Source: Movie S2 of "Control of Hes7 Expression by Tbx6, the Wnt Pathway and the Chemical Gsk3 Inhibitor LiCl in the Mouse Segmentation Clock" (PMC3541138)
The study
The authors examine what regulates the gene Hes7, a component of the mouse segmentation clock, in the presomitic mesoderm, the tissue from which somites form. They use promoter reporters in cells and embryos, and chemicals that act on the Wnt pathway.

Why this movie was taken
It is one of a set with an untreated control and different LiCl doses. LiCl is a chemical inhibitor of the kinase Gsk3. The tail of an E10.5 transgenic mouse embryo carrying a Hes7 promoter luciferase reporter was cut off up to the second somite and cultured at 37°C with 1 µM luciferin and 20 mM LiCl. Imaging began immediately after transfer to LiCl. The single grey panel appears to be bioluminescence: brighter means more reporter activity. The printed clock runs from 00:00 to 10:00, read as hours:minutes; 61 frames suggests about 10 min per frame. No scale bar or structure labels are visible in the two frames seen, and tissue orientation is not stated.

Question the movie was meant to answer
Where and when is the Hes7 reporter active in the tail during LiCl treatment, and how does its activity behave over time?

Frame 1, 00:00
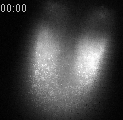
The presomitic mesoderm is two columns of unsegmented cells flanking the neural tube and notochord, fed by the tailbud behind and budding off somites in front. In mouse, Notch, FGF and Wnt signalling support Hes7 transcription there; Hes7 protein then represses its own gene and is quickly degraded, giving cycles of about two hours. Neighbouring cells stay roughly in step, with a phase delay toward the anterior, so expression sweeps forward as a wave. Lithium inhibits Gsk3, which should stabilise β-catenin and raise Wnt output; the test is whether this changes the level, place or rhythm of Hes7 promoter activity. Lithium has other targets too, so an effect would not by itself prove a Wnt route.

At transfer, the promoter is already active in both columns, which flank a dimmer midline and join through weaker signal at what is probably the tailbud. The strongest activity lies partway along one column, probably a wave caught mid-journey; the other column is weaker, through a real left–right difference or a tilted explant. Faint patches farther forward may be luciferase left over in newly segmenting tissue. With lithium only just added, this pattern is essentially the starting state, and one frame cannot show oscillation.

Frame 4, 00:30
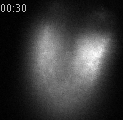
The Hes7 promoter is probably entering its off phase in the posterior presomitic mesoderm while a wave already under way carries on forward. Over this half hour the reporter falls in the tailbud region and in the rear of both columns, and the weaker column keeps most of its signal in its front half. In the stronger column activity holds for about 20 minutes, close to the display's ceiling, then eases, with its peak slightly farther forward.

Such a back-to-front decline fits Hes7 protein accumulating and repressing its own gene, with posterior cells ahead in phase. The light can drop this fast only if the luciferase is short-lived, or if light output per enzyme is falling. Lithium stress or changing luciferin or ATP supply could add to the general dimming, but would not obviously spare the front. The faint anterior patches also fade, supporting leftover reporter there. Whether the tailbud switches on again will test if the clock still runs in lithium.

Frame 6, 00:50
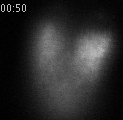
The wave already under way keeps moving forward while promoter output falls behind it. Reporter falls by about a third in the rear of both columns within 20 minutes but by only about 15–25% near their front tips. In the stronger column the front edge therefore nearly holds its place, even as the peak drops well below its earlier level. The weaker column likewise keeps its activity mainly in its front half. Cells at the front are probably still making some reporter, or have only just stopped, while those behind are repressed by accumulated Hes7 and are losing luciferase faster than they replace it. The front is dimming too, so general fading from lithium stress or limiting luciferin may add to the loss, but uniform fading cannot explain why the rear loses more.

The tailbud still dims, though less than the rear of the columns beside it, so a faint midline glow now stands out behind a darker zone. The tailbud may be nearing its trough ahead of them, as its earlier phase would predict, but no rise is visible yet, so a new cycle in lithium remains unproven.

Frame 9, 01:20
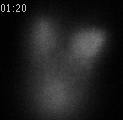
The Hes7 promoter is probably switching on again in the tailbud while the old wave runs out at the front of the presomitic mesoderm. Over these 30 minutes both columns lose much of their reporter, and the stronger one keeps a shrinking anterior domain with a rear edge that has retreated forward. The tailbud instead stops fading and becomes a distinct patch, seemingly a little brighter by 01:20, with a dim zone separating it from the columns.

Local recovery beside continuing decline is hard to explain by fading luciferin, ATP loss or general lithium toxicity. It fits Hes7 protein having decayed enough in the phase-leading tailbud to release its promoter, while the anterior cells make little new luciferase and lose what they have. So 20 mM lithium has probably not stopped the clock outright, at least this early. The gain is small, and the explant is shifting, so a change in focus or tissue thickness could contribute; a new wave spreading forward would be firmer evidence.

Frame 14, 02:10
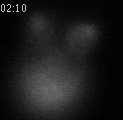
The tailbud has started a new cycle of Hes7 promoter activity under lithium, and the activity is reaching into the rear of one presomitic column. The small patch seen at 01:20 brightens over about 30 minutes, then broadens forward and toward the column that was weaker at transfer, until it is the strongest domain, while its peak level nearly levels off. The rear of the other column has stopped dimming but barely gains, so it trails by roughly half an hour. This recovery, steady over an hour while the columns fade, is hard to attribute to a focus shift, which strengthens the earlier tentative reading. Cells there have probably cleared enough Hes7 protein to transcribe again, with those just ahead following in phase; the two sides may be out of step, or the explant may be tilted.

The two anterior domains meanwhile shrink to faint patches at their front ends, as expected where a wave stalls near the next segment and residual luciferase decays; no somite boundary is visible. The opposite trends show that luciferin and ATP still support light output. The new domain is dimmer than the first wave was, so lithium may be lowering amplitude, but the wave may not have peaked.

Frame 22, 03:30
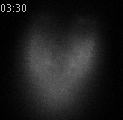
The new cycle has become a travelling wave: Hes7 promoter activity now passes from the tailbud into both presomitic columns under lithium, the evidence the 01:20 note asked for. The rear of the initially weaker column peaks first, near 02:30, and the rear of the other about half an hour later. After about 03:00 the wave's front moves up both sides and leaves the midline, probably neural tube and notochord, dim. By 03:30 the columns match or exceed the tailbud, which has dimmed modestly to its lowest level since 01:00, probably as its Hes7 protein builds up and represses the promoter again.

The old wave's anterior patches are almost gone, so its luciferase has largely decayed. The cells probably switch on in sequence rather than migrate, since this advance is too fast for cell movement.

The pattern now resembles that at transfer, roughly 3.5 hours ago, which hints at a cycle longer than two hours. The untreated control's first cycle after transfer is just as slow, and its output is also low around 03:00, so dissection or culture can account for both without lithium.

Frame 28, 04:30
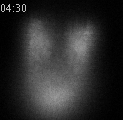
The clock enters another cycle in the tailbud before the previous wave has finished in front. Both columns gain Hes7 promoter activity until about 04:10–04:20 as their active domains shift forward, and the stronger then eases while its rear dims. The tailbud was weakest around 03:20–03:30; it is already recovering by 03:50 and rivals the strongest column by 04:30. Tailbud cells have probably degraded enough Hes7 to transcribe again, while anterior cells lag by much of a cycle.

The tailbud's two low points, near 01:00 and 03:25, lie roughly 2.4 hours apart, much less than the 3.5-hour pattern match in the last note. One interval is imprecise, so the cycle length is still loosely known.

Output now exceeds the 03:30 level in columns and tailbud alike, which weakens the idea that lithium lowers amplitude. Rising β-catenin could boost the promoter, but the untreated control also brightens from about 03:00–03:30 onward, so recovery in culture is enough to explain it. The zone between the waves still glows, perhaps from lingering luciferase or scattered light.

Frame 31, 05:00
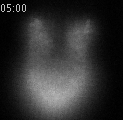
The third wave of Hes7 promoter activity seen in lithium is now spreading out of the tailbud as the second runs out in front. The tailbud reporter climbs steadily past its 04:30 level, and activity extends into the rear of both presomitic columns, by 04:50 forming a crescent around the dim midline. Cells just ahead of the tailbud have probably now cleared enough Hes7 protein to follow it in phase. The two rears brighten together this time, unlike the half-hour offset of the second wave.

Both columns meanwhile lose reporter. The stronger one falls most, mainly after 04:40, and fades from the rear so that its remaining signal sits near the front tip. These cells are probably repressed and losing short-lived luciferase. The gap between the waves darkens although the tailbud brightens, which favours decaying luciferase over light scattered from the tailbud.

The tailbud was last at its strongest around 02:00, so this interval is about three hours, longer than the 2.4 hours between its low points; the cycle is probably between the two. The clock therefore keeps its rhythm and order about five hours into 20 mM lithium, with no sign of constant activation.

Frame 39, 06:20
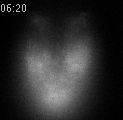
The third wave of Hes7 promoter activity has left the tailbud and entered both presomitic columns, while the tailbud stays active behind it. The crescent builds mainly at its flanks until about 05:30. From about 05:40 its front moves up both sides, slightly farther in one column, leaving the midline dim, while the rear falls behind it. The second wave meanwhile shrinks to small spots at the front tips, which are nearly gone by 06:20, as expected once cells there stop making short-lived luciferase.

The middle of the columns was last dark near 02:25 and is so again near 05:40, an interval of about 3.2 hours, longer than that between the tailbud's low points (near 03:25 and 06:05, about 2.7 hours). The wave is therefore not reaching the columns any sooner than before.

The tailbud differs this time. It dims by only about 10%, to a trough near 06:00–06:10 that is about twice the 03:30 level, then stands out as a compact patch. It is probably starting a fourth cycle. Incomplete Hes7 repression, stronger promoter drive or cells slipping out of step could each raise that trough, as could thicker tissue. The untreated control shows an equally shallow, raised trough at about the same hour, so Gsk3 inhibition is not needed to explain it.

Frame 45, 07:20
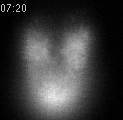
The fourth cycle is now clear: the tailbud's Hes7 promoter activity climbs steadily through the hour until it becomes the brightest domain. That confirms the 06:20 suspicion, since a rise this large goes well beyond a shallow wobble. Tailbud cells have probably escaped Hes7 repression again.

The third wave meanwhile moves forward in both columns. It strengthens modestly until about 06:50–07:00, mostly in one column, then roughly holds while its front edge keeps advancing. Reporter behind it falls until about 06:40–06:50, which separates the two waves; by 07:10–07:20 the rear presomitic mesoderm is filling in again, as cells there probably follow the tailbud. The second wave's last anterior remnants fade out.

The middle of the columns peaked near 04:15 and again near 07:10, so the cycle there is about 2.9 hours. The strong tailbud output is not by itself a sign of Wnt activation by lithium: the untreated control's tailbud brightens by a similar proportion over these hours, so adaptation to culture or thickening tissue could produce it.

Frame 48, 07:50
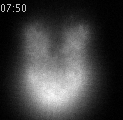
The fourth wave of Hes7 promoter activity spreads out of the tailbud into the rear of both presomitic columns, while the third reaches the front tips. The tailbud itself gains only a little, but its flanks brighten strongly and steadily and form a broad crescent whose two arms reach forward around the dim midline. Cells there have probably just cleared enough Hes7 protein to follow the tailbud in phase, so the gain now comes mainly from newly recruited cells.

Both columns lose reporter in their middle, most clearly after 07:30, while the front tips still gain slightly. The third wave is therefore still travelling as it fades: repression probably reaches the more posterior cells first, and short-lived luciferase decays there.

A comparable crescent formed around 05:00, so this repeat suggests a cycle of about 2.8 hours. The third wave needs about that long to go from the tailbud to the front tips, which is why two waves share the tissue. The zone between waves stays fairly bright, which could mean incomplete repression, overlapping luciferase or scattered light. Lithium has neither stopped the rhythm nor locked the promoter on after nearly eight hours.

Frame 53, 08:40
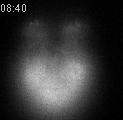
The fourth wave passes from the tailbud into the rear of both presomitic columns, while the third wave reaches its end. Tailbud reporter holds until about 08:00 and then falls steadily, probably as accumulated Hes7 protein represses the promoter again. The flanks keep gaining until about 08:10, so by 08:40 they nearly match the tailbud. The wave's front edge creeps forward, leaving a dimmer midline notch.

The third wave's mid-column signal drains away, leaving faint remnants at the front tips. This darkening beside a bright tailbud argues against scattered light as the main source of the glow between waves at 07:50; lingering luciferase is likelier.

The tailbud's fall of about a fifth is already deeper than its shallow dip near 06:00, but it starts from a higher peak and is still above that earlier trough, so whether the baseline keeps rising cannot be judged yet. After about 08:20, the flanks dim too, before any rapid forward sweep like that after 05:40. Weaker promoter drive, lithium stress, limiting luciferin or a focus change could contribute; whether the wave still sweeps forward will help judge its health.

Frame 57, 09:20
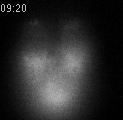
The fourth wave of Hes7 promoter activity does sweep forward, answering the doubt in the last note, and the tailbud is probably entering a fifth cycle. The crescent breaks up as reporter falls fastest in the rear of both presomitic columns, leaving one domain in each column, its peak clearly farther forward by 09:20. Rear cells have probably become repressed by Hes7 while cells ahead take their turn. The third wave's remnants at the front tips nearly disappear.

The tailbud dims until about 09:00–09:10, then holds or recovers very slightly as a compact patch, much as at 06:10–06:20, and from nearly the same level. Its baseline has therefore stopped rising. A real rise is still needed to confirm a new cycle. The middle of the columns was darkest near 02:25, 05:40 and 08:50, which puts the period there near 3.2 hours; the tailbud's own low points lie about three hours apart this time.

The advancing domains dim as they move, whereas the third wave strengthened until about 06:50. Weaker promoter drive, poorer synchrony or health, limiting luciferin or defocus could explain this, but the order of the wave persists after nine hours in lithium.

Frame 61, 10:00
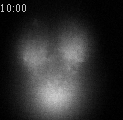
The fifth cycle is now confirmed: the tailbud's Hes7 promoter activity rises steadily from about 09:30 and is clearly the strongest domain by 10:00, probably because Hes7 protein there has decayed again. The fourth wave meanwhile moves forward in both presomitic columns. One domain roughly holds its level while its front edge advances; the other fades a little and lags slightly. The rear flanks darken, separating the waves, and the third wave's last anterior remnants almost disappear.

The tailbud's rise makes limiting luciferin or failing health unlikely as the main cause of the fourth wave's dimming, though local defocus or weaker synchrony remains possible.

Tailbud low points near 01:00, 03:25, 06:05 and 09:10 average about 2.7 hours apart, and the columns cycle in about 3. Ten hours of 20 mM lithium therefore neither stops the clock nor locks the promoter on: activity still starts in the tailbud and travels forward. The untreated control also cycles in about 3 hours, so no slowing by this dose is apparent in one explant of each. In other mouse explants, 10 mM LiCl likewise left the clock gene Lfng's cycle unchanged in most cases (PMC2686089). This movie does not show how far Wnt signalling rose.

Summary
Hes7 protein represses its own gene and is quickly degraded, so presomitic cells switch the promoter on and off. Anterior cells lag behind the tailbud, so activity travels forward without cells having to migrate. At transfer (00:00) both columns were active. This first wave shrank toward the front while the tailbud dimmed to a low near 01:00, then recovered. The second wave dominated the tailbud at 02:10 and ran up both columns after 03:00. Further tailbud low points came near 03:25, 06:05 and 09:10, giving about 2.7 hours per cycle there; the columns repeated about every 3 hours. The third wave swept forward from about 05:40 and the fourth after 08:40. By 10:00 a fifth cycle filled the tailbud while the fourth wave lay partway along both columns. Each decline probably reflects Hes7 repression combined with loss of short-lived luciferase, although Hes7 protein itself was not imaged. Under 20 mM LiCl the reporter therefore stayed rhythmic and spatially ordered for ten hours.

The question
The movie clearly shows where and when the reporter is active. Activity starts in the tailbud, spreads through the rear of both presomitic columns, moves forward and fades near the front, leaving the midline dim. Frames 01:20–03:30 show a full launch and advance, 04:00–06:20 and 06:20–09:20 show repeats, and 09:20–10:00 shows the next start.

Compared with the set's other movies, 20 mM LiCl leaves the rhythm largely intact. The untreated tail also cycles in about 3 hours, as do most ES-cell-derived presomitic colonies with a Hes7 reporter (150–180 minutes; PMC5869006). At 40 mM one tail cycles more slowly, with tailbud peaks about 3.5 hours apart, and another keeps its tailbud bright without a clear cycle for over three hours, though near the display's ceiling. With one explant per movie these differences are suggestive only. Neither β-catenin nor Wnt output is visible, and lithium has other targets.

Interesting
1. Waves cross the tissue slowly. Peaks take about 2.7–2.9 hours from tailbud to front tips, nearly a whole cycle, so two waves coexist (04:30, 07:20, 10:00). In the untreated tail the lag is roughly 1.5–2.3 hours, then about 1.1, with a similar period. Lithium may make anterior cells lag further, perhaps through altered Wnt signalling, but tissue length, tilt and shrinkage of the control's active region could contribute. Low to moderate confidence; compare kymographs across several explants, doses and a more selective Gsk3 inhibitor.

2. Tailbud peaks more than double from the second to the fourth cycle (02:10, 05:00, 07:50), and the trough doubles between 03:30 and 06:10, then levels off. The untreated tail does almost the same at the same hours, so recovery from dissection, adaptation to culture or thickening tissue is likelier than lithium. The rise is certain, its cause is not; image a constitutive luciferase alongside.

3. The rears of the two columns were about half an hour apart in the second wave (peaks near 02:30 and 03:00) but in step by the third and fourth. Left–right coupling, or both sides following one tailbud, could realign them, but tilt could explain part of the early difference. Low confidence; image several explants in three dimensions, with the halves separated or joined.

